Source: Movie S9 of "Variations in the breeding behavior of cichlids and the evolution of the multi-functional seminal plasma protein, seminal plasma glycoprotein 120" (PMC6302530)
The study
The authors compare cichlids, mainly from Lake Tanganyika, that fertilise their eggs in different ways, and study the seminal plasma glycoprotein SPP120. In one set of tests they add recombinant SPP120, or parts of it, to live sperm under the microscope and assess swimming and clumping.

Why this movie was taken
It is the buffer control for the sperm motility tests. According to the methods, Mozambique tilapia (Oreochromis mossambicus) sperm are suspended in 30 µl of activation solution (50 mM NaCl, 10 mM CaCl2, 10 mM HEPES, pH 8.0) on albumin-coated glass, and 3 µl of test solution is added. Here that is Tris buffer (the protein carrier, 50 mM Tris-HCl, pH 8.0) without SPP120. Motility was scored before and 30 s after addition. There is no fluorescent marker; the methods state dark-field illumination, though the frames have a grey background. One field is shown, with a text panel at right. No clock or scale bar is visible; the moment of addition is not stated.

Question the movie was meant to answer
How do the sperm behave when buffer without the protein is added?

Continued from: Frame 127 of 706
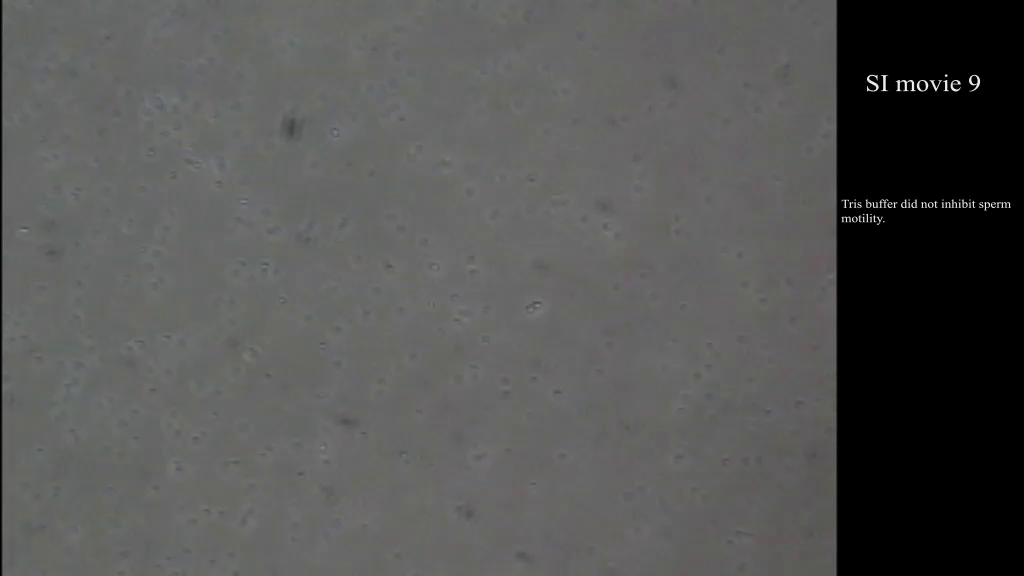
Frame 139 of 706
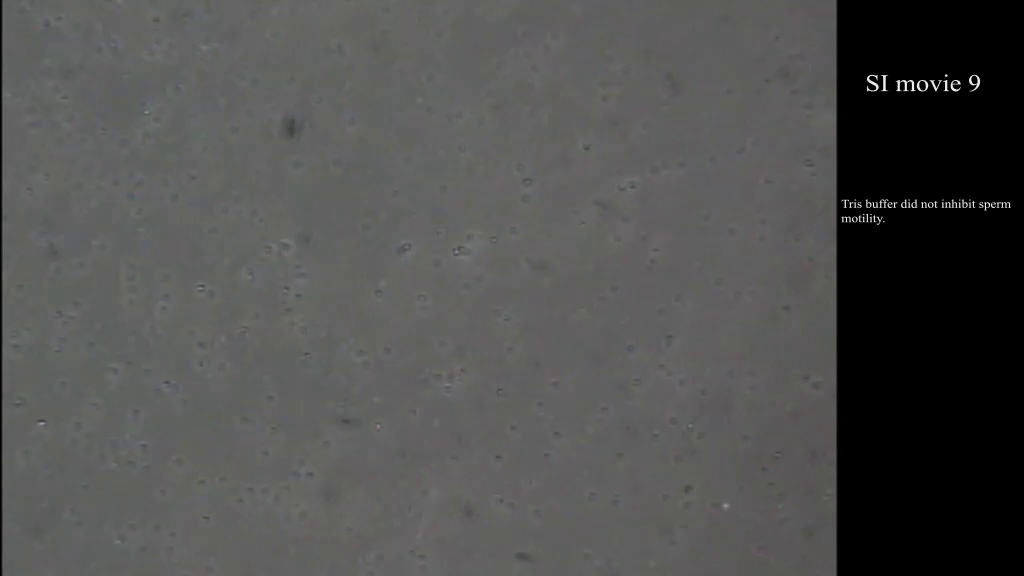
The sperm are now in the calmest liquid since the stirring began, and their behaviour begins to look like self-driven swimming. The bright pair noted at frame 127 can be followed through this interval: it drifts in nearly one direction, with large steps up to about frame 135 and almost none by frame 139. That slowing path fits residual flow dying away, with the pair carried passively.

Around it, single heads can now be followed for several views in a row, at up to about a head-width every two frames. They head in various directions, many of them away from the pair's path, so these cells are not simply riding the same drift. Dynein-driven flagella would produce this independent movement. It is the best support for motility yet, though flow that differs with depth could contribute while the liquid is still settling.

The pair's two heads stay side by side while their shared axis turns, so chance overlap is unlikely; it may be two attached sperm or a bit of debris. The rest stay dispersed, with no growing aggregate. With Tris probably already in, it has not obviously stopped swimming.

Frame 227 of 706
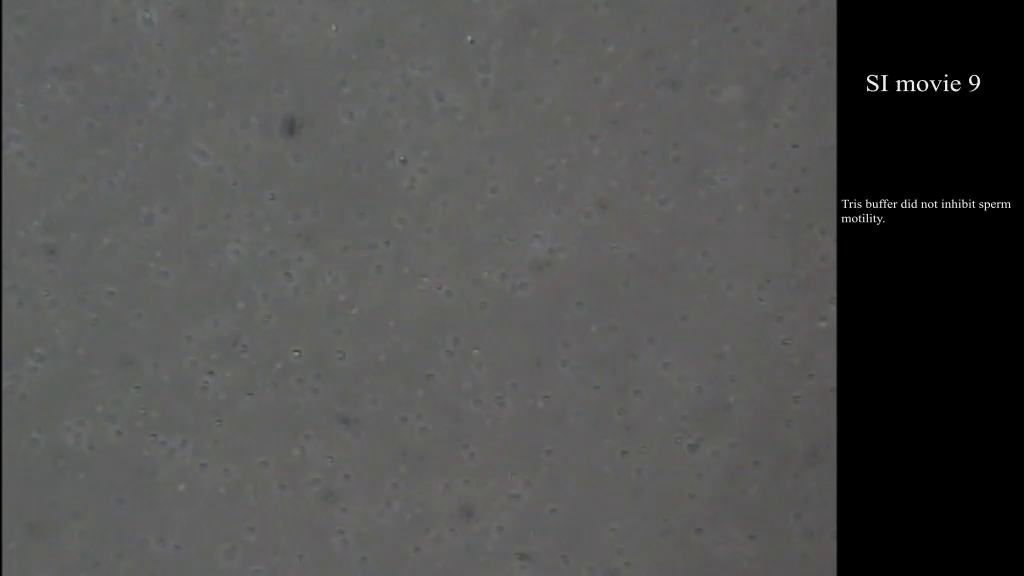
The sperm now swim under their own power, in the longest undisturbed stretch so far. The field never brightens, and many single heads can be followed from view to view along smooth, straight or gently curved paths. The moving ones cover about their own width every two frames, and their headings are spread around the whole circle. A pale body near the field's edge, by contrast, creeps steadily one way more than ten times more slowly. A shared current could not send neighbouring heads in different directions, so flagellar dynein is still burning ATP in many cells. Their speed is close to that of the few swimmers traceable before the disturbance.

About a quarter of the heads that can be followed barely move, so the population is mixed. Fewer heads are in view than before the disturbance, perhaps half as many specks. A one-tenth dilution cannot explain that, so a different focal depth or cells swept aside by the mixing is likelier than loss of cells.

Loose rows and groups do not persist between views, arguing against lasting attachment. With Tris probably in, it neither stopped nor clumped most sperm over this interval.

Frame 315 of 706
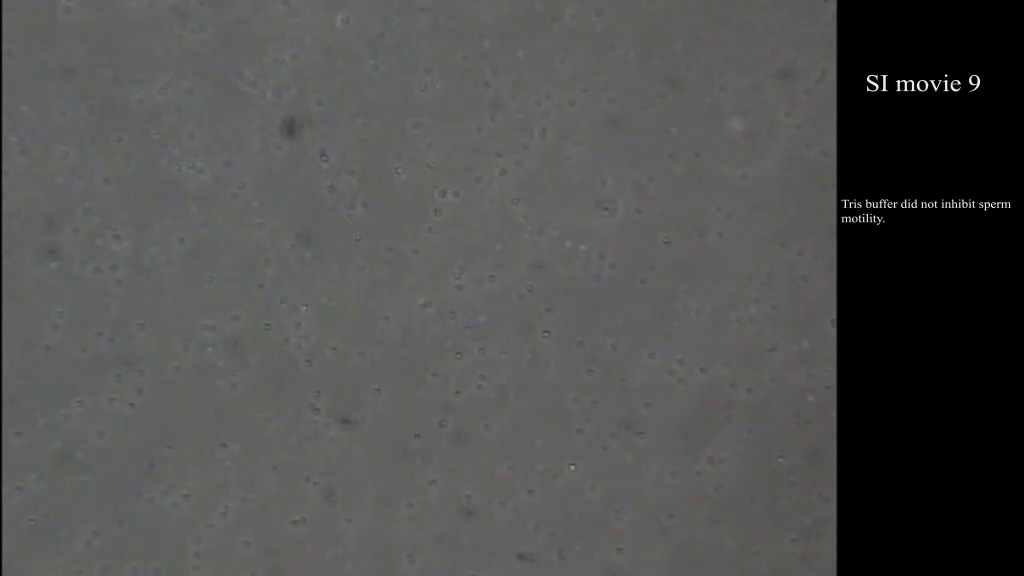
The sperm keep swimming throughout this interval, with no sign that Tris is stopping or gathering them. Individual heads can be followed over successive views, each moving close to its own width every two frames, in headings that cover the whole circle. The large pale body near the field's edge creeps slowly in one direction, about ten times slower. It is therefore probably free and acts as a passive tracer of weak flow at its own depth, too slow to explain the heads' movement. Dynein-driven beating explains it, because neighbours cross and pass one another on separate courses.

Roughly a quarter of the followed heads hardly move. They may be weakly beating, unactivated or lightly held; this view cannot separate these.

The most compact group, a few heads crowded near the middle of the field around frames 283 to 303, comes apart by about frame 307. It was therefore a brief meeting rather than attached cells. Elsewhere cells remain plentiful and mostly single, so there is no mass clumping.

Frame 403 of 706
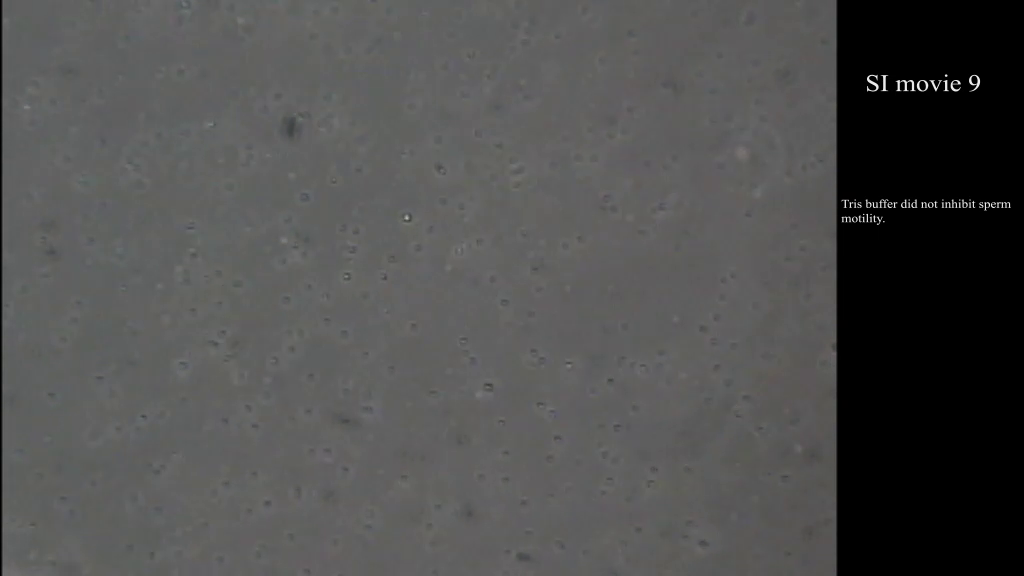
The sperm keep swimming in Tris, and most have stuck neither to the glass nor to one another. Followed heads still move close to a head-width every two frames in all directions, while the large pale body near the field's edge continues its slow, steady creep about ten times slower. Weak drift at that body's depth therefore still cannot explain the movement. In several views a few heads are smeared into short bars while nearby ones stay round, as expected if individual flagella drive some cells faster than others.

One unusually bright head can be followed at every view from about frame 340 to 403. It crosses much of the field and then swings round in a tight curve and back, somewhat faster than most of its neighbours. Steady flow cannot do that, so it is a single sperm swimming on a curved path, the clearest case of self-propulsion so far.

About three in ten followed heads barely move, and at least one only edges along over most of the interval. These may be weak, unactivated or loosely held cells. Cells remain dispersed, with no growing aggregate.

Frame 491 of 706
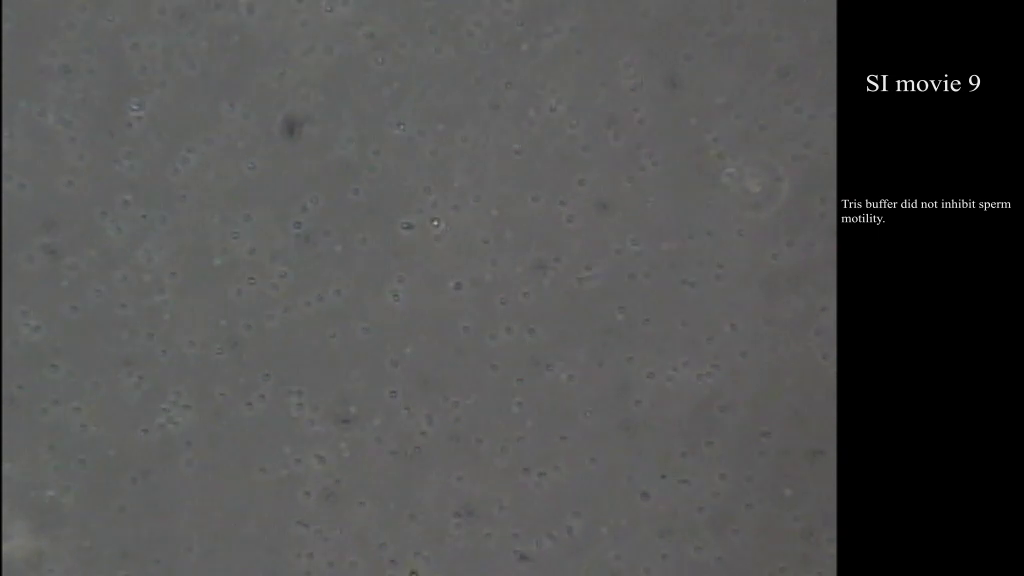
Most sperm that can be followed go on swimming in Tris, and two of them show it unmistakably by swimming in circles. The bright head circles between two and three times on loops roughly ten head-widths across, and a darker, elongated head nearby completes most of a loop between about frames 401 and 445. No steady current could carry two neighbours round separate loops. A flagellum that bends more to one side than the other steers a sperm this way, and nearness to the glass often favours it. Other bright specks are visible at times, but the circling one stays distinct.

The pale body near the field's edge creeps on. One dark head keeps to a small neighbourhood from about frame 435, shifting only about a third as far as that body, so light tethering to the glass or weak beating fits better than free drift. About a quarter of the followed heads are this slow or nearly so, and some cells in any sample fail to activate.

If the movie runs at the rate implied by its companions, the 30 s score would fall about here, with most followed cells still swimming. A loose group of heads at frame 491 is not a dense aggregate.

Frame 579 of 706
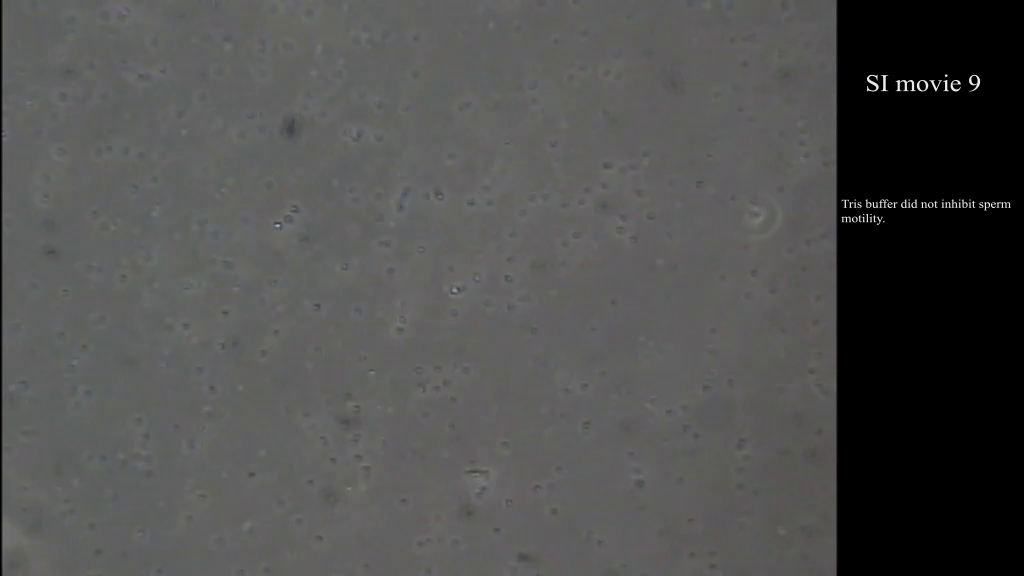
Most of the sperm that can be followed still swim in Tris: their heads move close to a head-width every two frames, with headings spread almost evenly round the circle. The bright sperm keeps circling in the same sense, adding about two more loops, so its beat is sustained and lopsided. There is no settling into a stationary field and no dense aggregate, although about three in ten followed heads barely move.

The pale body near the field's edge creeps on in its usual direction. A small pale speck elsewhere drifts the same way by almost the same distance, so both are probably passive and report one weak shared drift. A larger pale mass in the opposite corner instead stays at or slips out across its nearest edge, so the drift is not the same everywhere. The first body's halo also tightens, so its depth or the focus has changed, and the number of visible heads cannot be used to estimate the motile fraction.

The head that seemed held in one small neighbourhood is still found there at most views, shifting back and forth by about a head-width. Loose tethering to the glass or weak beating fits this. It lies beside a fixed dirt mark, so its apparent neighbour there is not a contact between sperm.

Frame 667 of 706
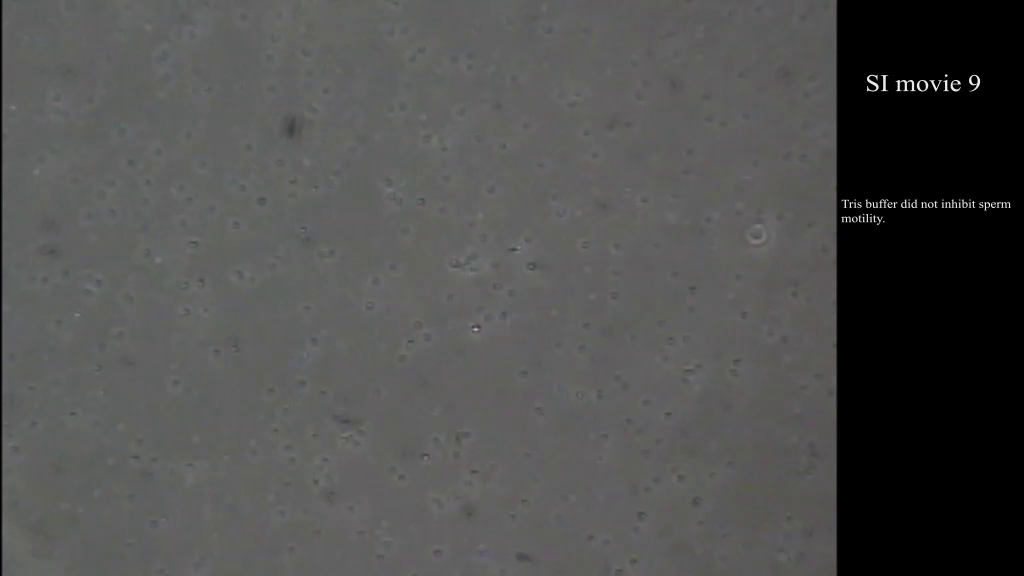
Most of the sperm that can be followed still swim in Tris, moving at much the same speed as in the previous interval and in all directions. The pale body near the field's edge creeps less than about two of its own widths over the whole interval, and sharpens into a compact ring as its depth or the focus changes. The bright sperm circles once or twice more, then from about frame 639 leaves its loop and swims a much straighter course. Its flagellum has therefore changed from a lopsided to a more even beat, or the cell has moved away from whatever held it in a circle.

Rather more than a third of the followed heads are now slow. One pale, blurred speck glides smoothly one way several times faster than the pale body, so either flow differs with depth or this is a slow swimmer.

The head held beside the dirt mark is still there near frame 597. From about frame 625 to 667 a nearly still head sits one or two widths away, probably the same cell, so loose tethering remains likely. A loose cluster near the centre at frame 667 has formed from heads arriving separately, and most cells elsewhere remain apart. There is still no sign of mass clumping.

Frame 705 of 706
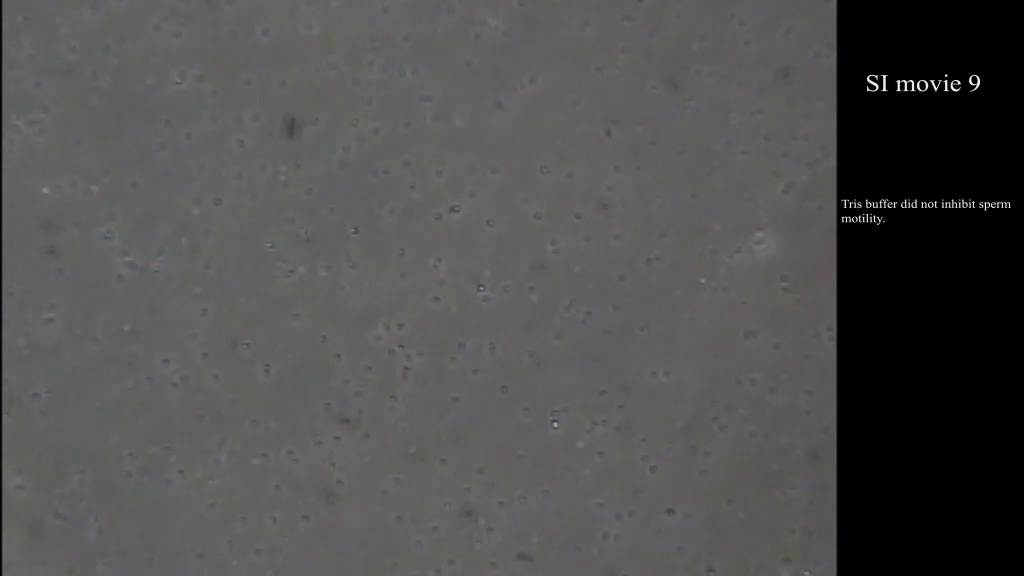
Most followed sperm still swim as the movie ends, with heads moving on separate courses in every direction. The loose central cluster of frame 667 has come apart by about frame 687, so it was a passing crowd rather than agglutination, and the small groups at frame 705 are not dense aggregates.

One bright head can be followed throughout, moving along a nearly straight path at about the speed of its neighbours. It is the same sperm that circled earlier, so this is swimming and not drift of a passive cell or debris. The pale body creeps in much the same direction only far more slowly. A pale speck elsewhere glides at an intermediate pace, so flow probably differs with depth.

The moving heads are perhaps a tenth to a fifth slower than in the first calm stretch, and about three in ten followed heads barely move. Running down of ATP would slow them this way, but focus has also improved, which makes slow heads easier to follow, so the decline is only suggestive. The movie agrees with the authors that Tris neither stops nor clumps most sperm.

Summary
Tilapia sperm are single cells driven by a flagellum, whose dynein motors burn ATP. From other work, osmolality sets when tilapia sperm activate, and in this species acclimation of motility to salinity involves raising calcium inside the cell (PMC4273931). Here flagella are unresolved, so swimming is inferred from movement of the heads.

In frames 1 to 41 the sperm are dense and dispersed, and a few can be followed swimming. Between frames 41 and 43 they blur abruptly, and until about frame 123 the liquid is repeatedly disturbed: heads vanish, streak in a shared direction and return (losses near 51, 81, 96, 107 and 117). Companion SPP120 movies, with addition stated at 2 s, show the same blur followed by brightening, so Tris probably went in between about frames 43 and 59. The cells return mostly single, though with about half as many specks in view, probably from a different focal depth or mixing. From about 127 to 139 residual flow dies away.

From then to 705 individual heads can be followed. Moving ones cover close to a head-width every two frames, with headings all round the circle, while a larger pale body creeps one way about ten times slower. One bright sperm loops repeatedly until about frame 639, then swims nearly straight. Loose groups, such as those near frames 300 and 667, disperse without becoming aggregates.

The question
When buffer without SPP120 is added, most sperm that can be followed keep swimming, and they stay separate. The movie answers the question well for gross motility and clumping. The best evidence is the spread of headings in frames 139 to 705 and the circling sperm, which drift cannot explain. In the companion movie whose panel says the N-terminal part of SPP120 immobilised the sperm, most heads instead hold their places. Absence of mass clumping is clear at frames 315 and 705.

Frames 43 to 123 cannot test motility, because flow and refocusing dominate. With no clock, the 30 s score can only be estimated: at the rate implied by the companion movies it falls near frames 400 to 490, where swimming continues. About a quarter to a third of the followed heads barely move, and the moving ones are perhaps a tenth to a fifth slower by the end. Without a reliable count before addition, and with focus changing, neither can be blamed on Tris.

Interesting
1. The sperm can circle and then straighten. One bright sperm makes between six and seven loops in one sense between about frames 403 and 639, and a second makes most of a loop near frame 420. A lopsided beat near the glass would do this. In another fish, sperm begin on circular paths that become linear (PMC13440221), and in human sperm calcium is tied to switching between swimming behaviours (PMC8812456). Confidence in the loops is high, in the cause low. High-speed imaging with a calcium dye would test it.

2. The sperm differ in activity. One head stays in a small neighbourhood from about frame 435 to 597, moving less than the drifting pale body, so it is probably lightly tethered or weakly beating. The slight late slowing could be ATP running down, or better focus on slow cells. Confidence is moderate for the mixture and low for the slowing. A viability dye and a membrane-potential dye for mitochondria, with a matched count before addition, would help.

3. The larger pale body, followed for much of frames 171 to 705, drifts steadily and does not behave like a sperm. It could be an immature germ cell, a shed duct cell or debris; its change in halo suggests altered depth or focus. Confidence in its identity is low. A DNA stain and higher magnification would help.

